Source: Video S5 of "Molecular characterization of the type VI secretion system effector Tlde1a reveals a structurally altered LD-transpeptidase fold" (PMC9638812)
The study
Tlde1a is a Salmonella Typhimurium toxin, already known to act on the peptidoglycan of target bacteria. The authors examine its structure, change single conserved residues, and test each variant by expressing it in E. coli and with purified protein.

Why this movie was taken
It is one of ten time-lapses (Videos S1 to S10), each of E. coli carrying the wild-type toxin or one point mutant. Here the plasmid is pBRA SP-Tlde1 W93A: tryptophan 93 is replaced by alanine, and a signal peptide sends the protein to the periplasm. Cells lie on an LB-agarose pad with 0.2% L-arabinose, which induces expression, plus streptomycin. The view is a single greyscale panel, apparently phase contrast (a Ph3 63x oil objective was used), with no fluorescent marker. Images were taken every 15 min at 30 °C for 17 h; the printed clock (hours:minutes) runs from 00:00 to 17:00. Scale bar 5 µm.

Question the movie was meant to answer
How do the growth, division, size and shape of E. coli cells change, if at all, while they express this variant?

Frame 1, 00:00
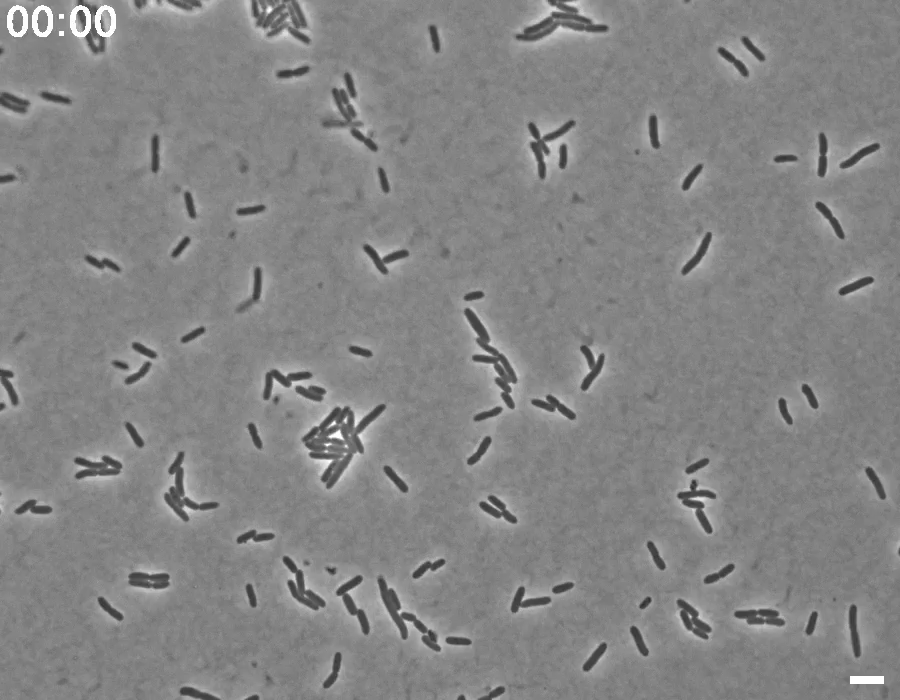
Each rod here is an E. coli cell whose shape is held by its peptidoglycan sacculus, a mesh of glycan strands crosslinked by short peptides in the periplasm that resists turgor. Normally, MreB-guided synthesis inserts new wall along the sides so the rod lengthens at constant width, and the FtsZ-organised divisome then builds septal wall at midcell.

Tlde1a attacks this material. Earlier work showed that the wild-type toxin cuts tetrapeptide stems and swaps in other D-amino acids, which should deprive crosslinking enzymes of their donor peptides. Arabinose now induces the W93A variant, and the signal peptide carries it across the inner membrane to its substrate. If tryptophan 93 is needed for activity or folding, the cells should keep growing as ordinary rods; if not, they may swell, fail to divide or lyse.

At the start the walls appear sound. Most cells are uniformly phase-dark, so their cytoplasm is retained, and they are straight rods of even width, roughly 3 to 6 µm long. Several are constricted at midcell or lie end to end as probable sisters, suggesting that division was active before imaging. A few pale rods may be lysed or out of focus. One still frame cannot show growth, and little toxin has probably accumulated yet.

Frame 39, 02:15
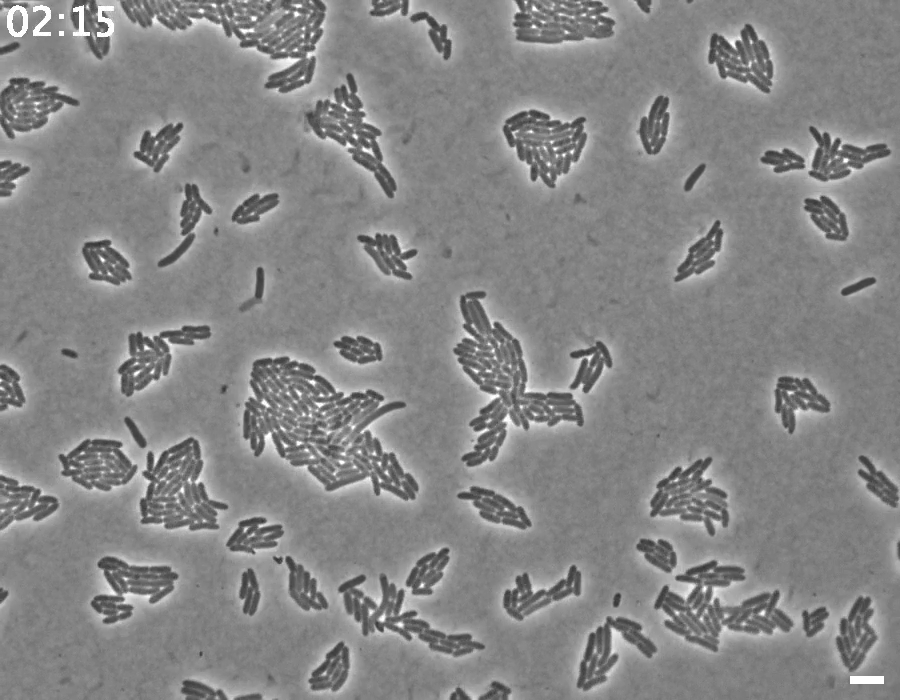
Most of the bacteria are growing and dividing quickly, so wall synthesis and septation both still work after more than two hours on arabinose. Growth starts slowly, with cell area doubling in roughly 90-100 min at first, and speeds up to about 65-75 min in the second hour as the cells adapt to the pad. Total area rises about threefold. Isolated rods have become compact microcolonies of roughly four to ten cells; the largest come from rods already constricted at the start, so part of the rise in number is divisions that were under way. Daughters slide alongside each other, and neighbouring colonies merge as they expand. The progeny remain straight, phase-dark rods of similar width, without obvious swelling or a wave of lysis, so the sacculus is still holding turgor.

A minority behave differently. A few isolated rods neither lengthen nor divide yet stay dark, so they are arrested rather than lysed. Two others elongate into curved cells without visible division: the isolated one goes from about 4 to 6.4 µm in the first hour and then stops, while the other projects from the edge of the large central colony. These could reflect toxin, plasmid loss under streptomycin, or ordinary variation.

This fits a W93A protein with weakened activity or stability, but toxin may still be accumulating, and wall damage may appear only after several rounds of growth.

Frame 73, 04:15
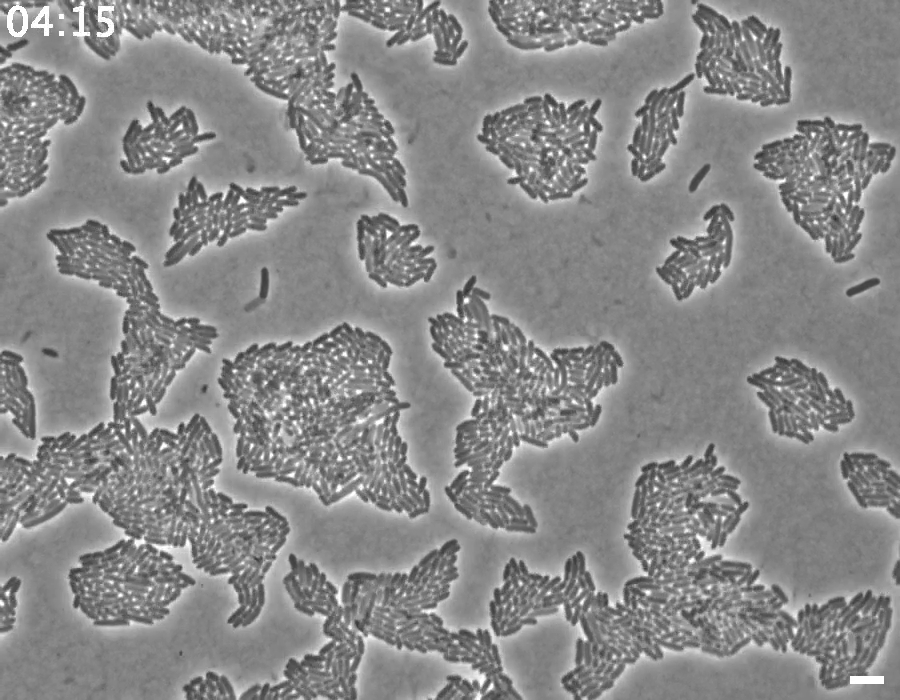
Most of the bacteria still build intact wall and complete septa after four hours on arabinose, but the population is growing more slowly. Colonies that can be followed separately have expanded only about two- to threefold in two hours, implying a mass doubling time of roughly 75 to 120 min, with the slowest growth toward the end. Small isolated colonies slow too, so crowding is unlikely to be the whole cause; expression cost, falling nutrients or oxygen, or weak residual toxin activity could contribute. The cells are still narrow, phase-dark rods and perhaps slightly shorter, as expected if division keeps pace with slowing growth, with no clear swelling or lysis.

Colonies merge as they expand, and the darker, mottled patches inside the large ones probably mark cells buckling into a second layer. Three isolated rods remain arrested but dark, and another is engulfed by the colonies growing around it. The small curved cell has neither lengthened nor visibly divided in these two hours, so its growth has stalled as well as its division; it becomes the tip of a colony that grows up beside it. The curved cell in the central colony is progressively enclosed by its neighbours, which makes its length hard to judge.

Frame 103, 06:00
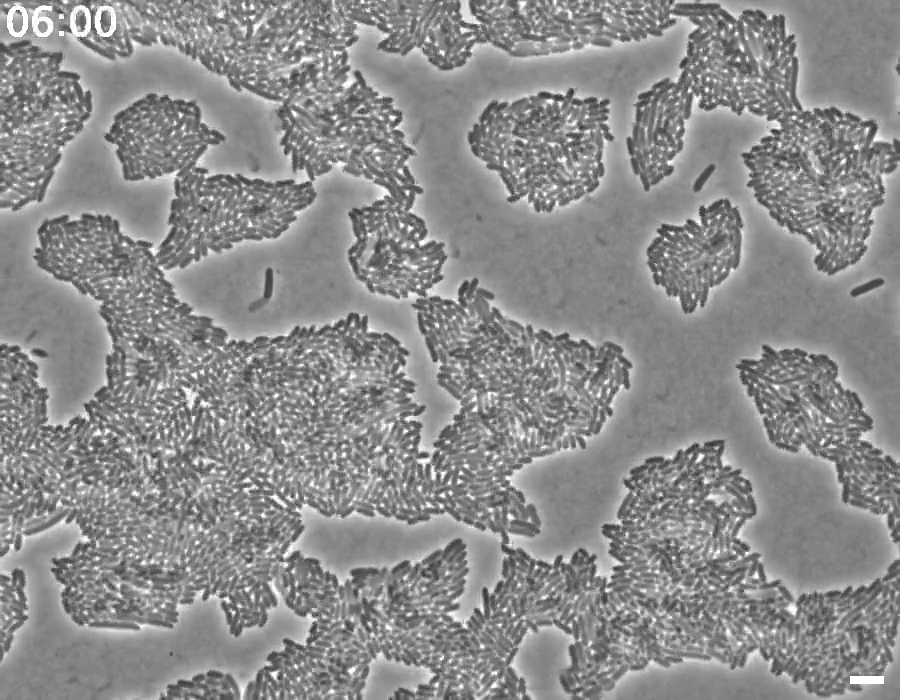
The bacteria are still growing but slowing further, while division continues and produces shorter cells. Separate colonies expand only about 1.3- to 1.8-fold in 105 minutes, corresponding to area doublings of roughly two to four hours, although any second layer would hide some growth. Most rods now look closer to 2-3 µm than 3-4 µm, so septation is outpacing elongation. In other E. coli cultures, such reductive division accompanies approach to stationary phase, and dwindling nutrients or oxygen are the likeliest cause here. In the companion movie of the C131A variant, which lacks the conserved cysteine, the cells also slow and become short rods, so active toxin is not needed for this; W93A cells spread a little more slowly, which could mean mild residual stress or a difference between pads.

A rare cell does the opposite. One rod along the lower border of the lower-left sheet lengthens from about 5 to nearly 8 µm at even width without dividing, so it is still inserting side wall but not completing a septum.

Growing cells push neighbouring colonies together, and the lower-left colonies fuse into one sheet as the gaps between them close. No clear lysis or swelling appears in most cells, so W93A still causes no widespread wall failure after six hours. The three isolated rods remain dark and arrested.

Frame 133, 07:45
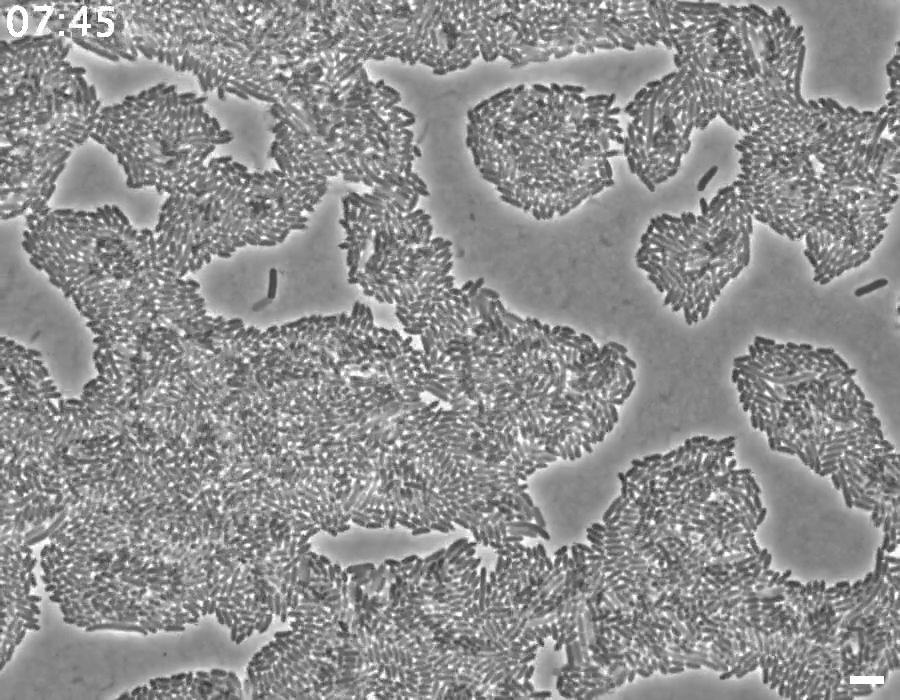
The bacteria are now close to stationary phase, adding little mass but keeping their walls intact. The separate colonies spread only about 1.2- to 1.35-fold in 105 minutes, equivalent to an area doubling of roughly four to seven hours, though stacked cells could hide some growth. Edge cells slow too despite bare agar beside them, so lack of space is not the limit; shared depletion of nutrients or oxygen is more likely, and a mild toxin burden remains possible.

The remaining growth still pushes colonies together: the upper-left colonies join their neighbours, and the cleft beside the central colony closes to small gaps. Most cells remain short, narrow and phase-dark, and the bright specks between them fit optical halos in tiny gaps rather than lysis. The undivided rod on the lower-left border is an exception: it lengthens from nearly 8 to about 9 µm and begins to bow, so its side wall still grows while a septum fails to complete. W93A therefore shows no general block to septation or wall failure, although slow growth itself could mask wall damage. The three isolated rods stay arrested and dark, retaining their contents.

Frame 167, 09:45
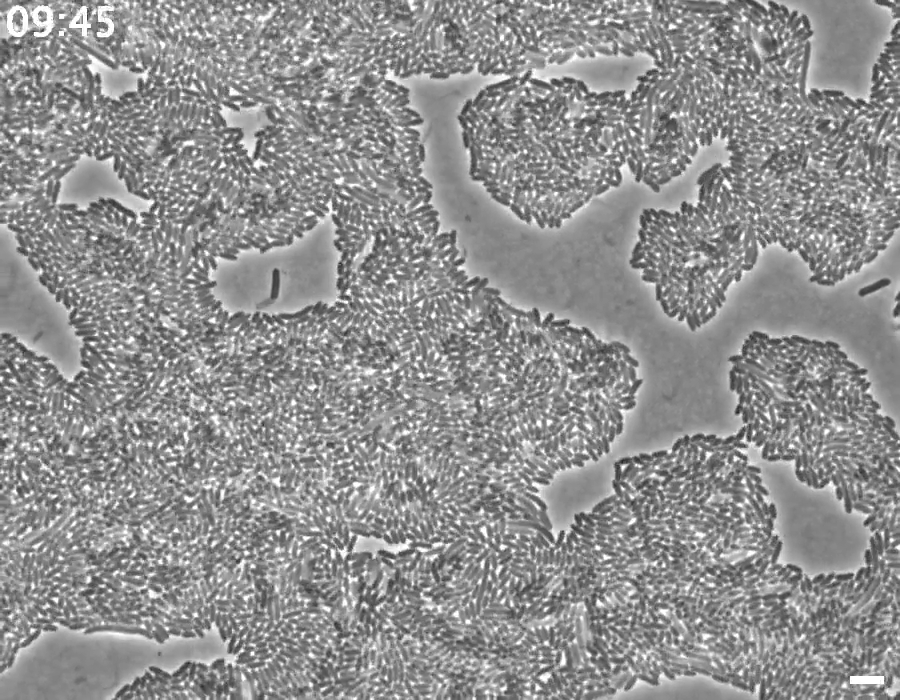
The bacteria are still adding a little mass, but more slowly than before: the discrete colonies on the right enlarge only about 1.1- to 1.2-fold in two hours, equivalent to an area doubling of roughly eight hours or more. Their open edges creep outward by about a micrometre. Enclosed gaps shrink more obviously, probably because growth within the surrounding sheet pushes cells in from several sides. The cleft below the central colony nearly closes, and the rounded colony at the top fuses with its right-hand neighbour.

Almost all cells remain short, narrow and phase-dark, but two edge cells depart from this. On the small colony to the right, a long edge cell broadens at one end into a club about 1.6 µm wide, close to twice its neighbours, as though its side wall were giving way locally to turgor; two closely pressed cells are a less likely reading. The lower-left filament lengthens to about 10 µm without dividing. Weak residual W93A activity could cause both, but so could chance defects in single cells. Such isolated cases still argue against a severe wall defect in the population, while near-starvation probably reduces the wall synthesis that would expose a weaker one.

Two isolated rods stay dark and the same length. The third is now touched by the advancing colony beside it, so its contact with other cells reflects their growth, not its own recovery.

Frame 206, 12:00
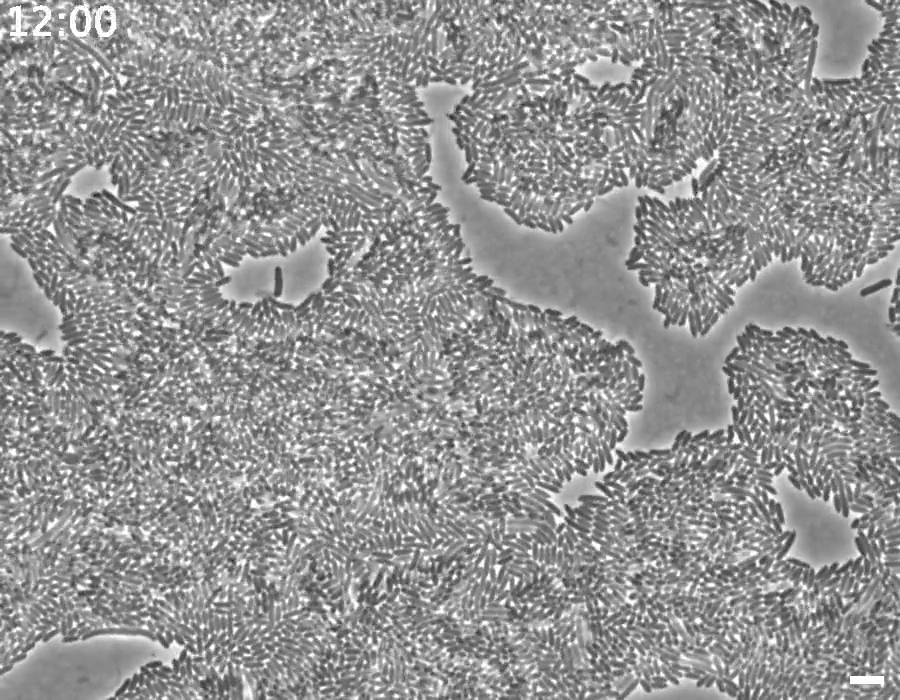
The bacteria are still growing slowly and most keep their walls intact, with the growth now showing mainly as closure of enclosed gaps. Open colony fronts advance only about a micrometre in 135 minutes, much as before. The narrow cleft below the central colony seals early, two small upper-left gaps close later, and the pocket around the lone rod loses about two-fifths of its area. Each pocket collects small displacements from cells all around it, so its closure does not mean that growth has sped up. Many border cells now point their poles into the gaps, probably because neighbours push them along their long axes.

Most cells remain short, narrow and phase-dark. The club-shaped cell on the right-hand colony stays about twice as wide as its neighbours and turns paler as they surround it, which could mean it is losing contents or has simply lost its contrast with the agar. The lower-left filament reaches nearly 12 µm. Twelve hours of W93A induction therefore produces no general block in septation or wall failure, only these rare exceptions, although expression is not measured here and scarce nutrients may hide mild toxicity. The lone rod and the one on the right stay dark without lengthening.

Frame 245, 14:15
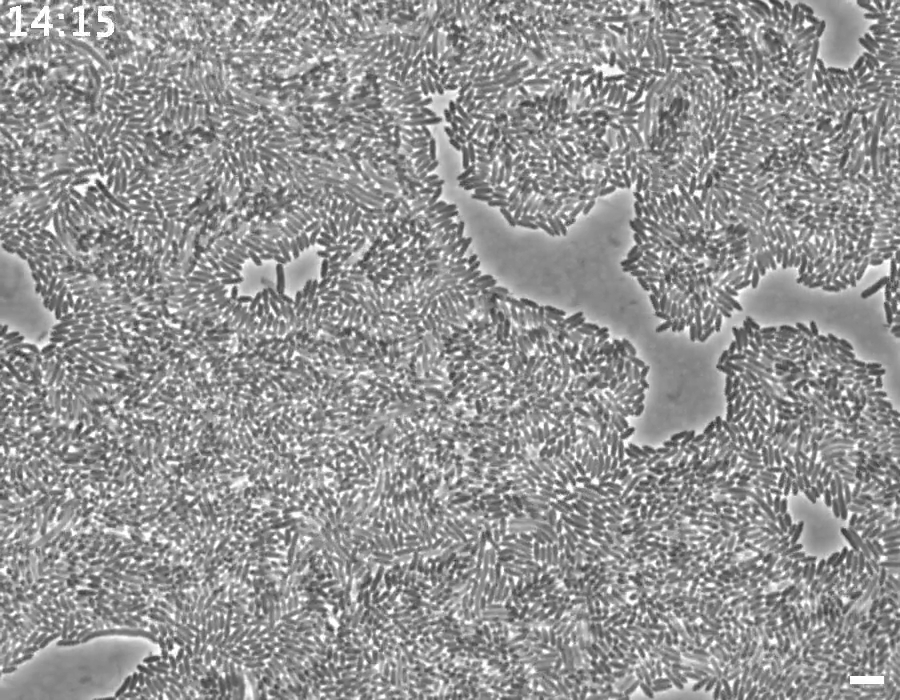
The bacteria are still adding a little mass, enough to close small spaces but barely to advance into bare agar. The walls of the wide central channel each move in by less than about a micrometre in 135 minutes. Over the same time the pocket at the lower edge of the central colony and the one beside the upper right colony seal, and the lower right pocket loses about half its area, as does the pocket around the lone rod.

Cells along closing borders remain short, dark and even in width. The curved filament at the lower left edge, now roughly 12 µm, adds well under a micrometre as growth fades, and no second filament appears beside it, so there is no sign of a spreading division block. The pale, broad cell of the right-hand colony persists inside the sheet and is not joined by others along the open edges. Fourteen hours of W93A induction thus causes no widespread lysis or swelling, though slow wall synthesis may mask weak activity.

The two lone rods stay dark and unchanged in length; advancing neighbours now touch or nearly touch them.

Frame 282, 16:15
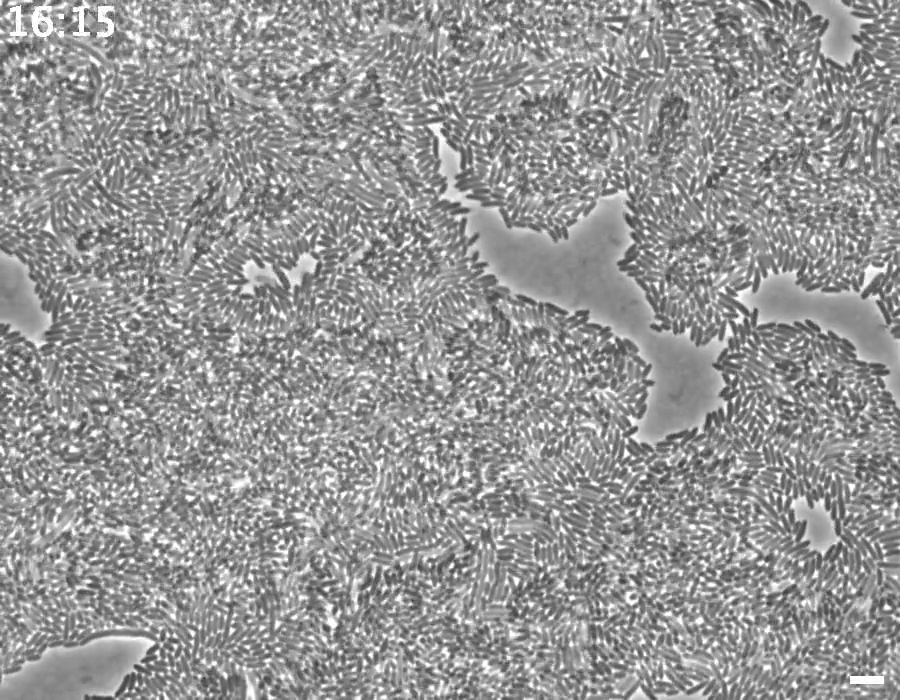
The bacteria are still adding a trace of mass, now detectable almost only where small displacements converge. Over two hours the walls of the broad central channel move in by about half a micrometre or less, yet cells from facing colonies meet across its narrow link to the right-hand channel, leaving only slivers between them. Its upper tip and two small gaps near the top fill, and the lower right pocket loses roughly a third of its area. Growth deep in the sheet probably supplies this push, since starved rods barely need to lengthen for their shifts to add up.

Border cells remain short, even-width and dark, and the lower left filament does not visibly lengthen. Sixteen hours of W93A induction thus brings no new swelling at the edges, no filamentation wave and no visible lysis wave; near-dormant wall synthesis makes this late test weak, so the early rapid divisions remain the stronger evidence for low toxicity.

Neighbours now crowd and tilt the arrested rod in the central pocket, making its length hard to judge; the right-hand rod stays dark, also hemmed in.

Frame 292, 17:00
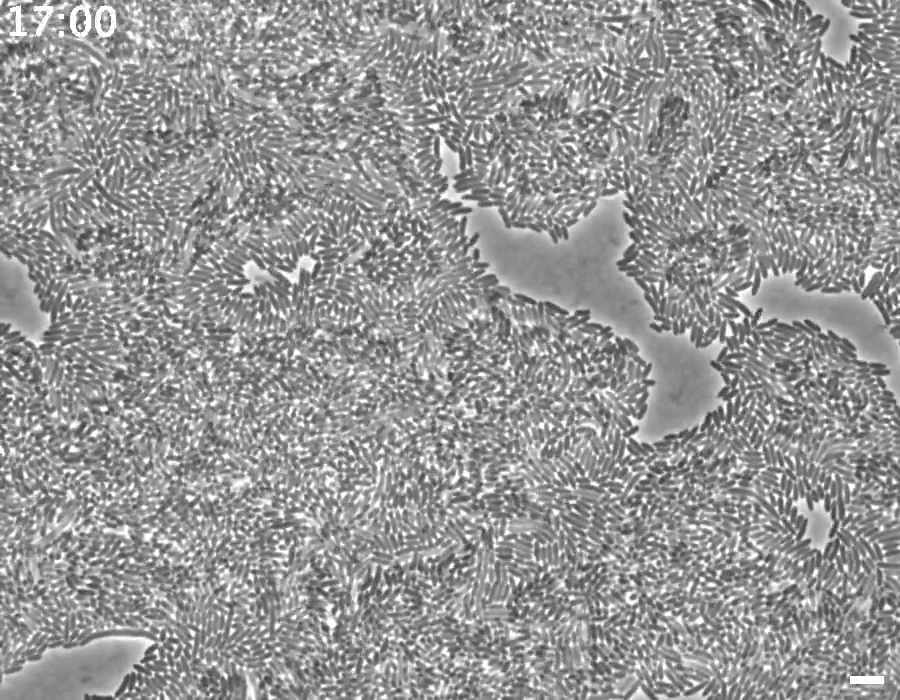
The bacteria have almost stopped growing but most keep intact walls, and the last trace of growth again shows only where cells converge. Over 45 minutes the broad channel walls barely move, while the lower right pocket and the small central pocket each lose roughly a quarter of their area and the tip of the upper slit shrinks slightly. Border cells are still short, even-width and dark, with no new swelling, filaments or lysis, as expected of starved cells that make little new wall yet hold their turgor.

Across 17 hours, most W93A cells grew, divided and then shortened as growth slowed. In the companion movie of the wild-type toxin, by contrast, cells form long, curved bodies by about 04:15, balloon over the next hours and are largely pale remains by 17:00. Losing tryptophan 93 therefore greatly weakens the toxin's effect, whether through catalysis, substrate binding or stability. The first divisions may precede toxin accumulation, so continued division between about two and six hours, when wild-type cells are already failing, is the best evidence. One club-shaped cell and one filament leave room for slight residual activity. Without a measurement of the variant in the periplasm, poor production or export remains possible.

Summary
E. coli keeps its rod shape by inserting peptidoglycan along its sides, and divides by building a septum at midcell. Wild-type Tlde1a is known to edit the tetrapeptides that crosslink this wall. Here the cells are induced to make the W93A variant for export to the periplasm.

Most cells grew normally at first: rods of about 3-6 µm became microcolonies by 02:15 as total area rose threefold, with doublings of about 65-75 min in the second hour. Doubling slowed to roughly 75-120 min between 02:15 and 04:15, and to several hours by 07:45. Septation continued as elongation slowed, so cells shortened to about 2-3 µm from 06:00. Colonies fused into a sheet with stacked patches, and by 17:00 only small gaps were still closing. Even open edges slowed, which points to shared nutrient or oxygen depletion, probably stationary phase. There was no wave of swelling or lysis. A few rods never grew, one edge cell became a filament and one probably swelled into a club.

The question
While induced to express W93A, most cells grow, divide and keep a narrow rod shape. Their main change is shortening as growth slows, without widespread filamentation, swelling or lysis. The frames from 02:15 to 06:00 are the best evidence, because cells were still making wall and septa after hours of induction; 09:45 to 17:00 test the wall weakly, since growth is slow.

The companion movies sharpen this. Wild-type cells elongate by 04:15, balloon by 06:00-09:45 and mostly end as pale remains. Cells with C131A, which lacks the conserved cysteine, grow into a full sheet of short rods. W93A resembles C131A far more than wild type, so tryptophan 93 matters for the toxin's effect. It spreads somewhat more slowly than C131A from about 03:00 and leaves about 6% of the field bare where C131A leaves almost none; weak activity or pad differences could explain this. Replicate pads, an empty vector and a measure of periplasmic protein are needed to separate activity from production.

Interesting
1. Three isolated rods stay dark without growing while neighbours multiply (followed from 00:00; two still clear at 09:45). Similar rods sit in the C131A movie, so active toxin is not required. They could be dormant, dead but intact, or plasmid-free and stopped by streptomycin. Arrest is certain, its cause unknown. Membrane-potential dye, a plasmid reporter and transfer to fresh medium would separate these.

2. The arrested rod in the central pocket touches a pale, rod-shaped partner from 00:00. Neighbours later push and turn this pale body (12:00 to 17:00), so it is a real object rather than blur, probably a cell lysed before imaging by handling or leaky expression. Moderate confidence. Propidium iodide and glucose-repressed controls would test it.

3. Two edge cells depart from the rod form. One on the lower left grows from about 5 µm at 04:15 to about 12 µm at 12:00 without dividing; a C131A cell does likewise, so this needs no toxin activity. Another, on the small right-hand colony, broadens to about 1.6 µm between 06:00 and 09:15 and later pales, reminiscent of wild-type ballooning. I favour a rare residual effect on the wall, with low to moderate confidence, since paired cells could mimic it. Membrane stain, FtsZ-GFP and counts of swollen cells in W93A against C131A would decide.

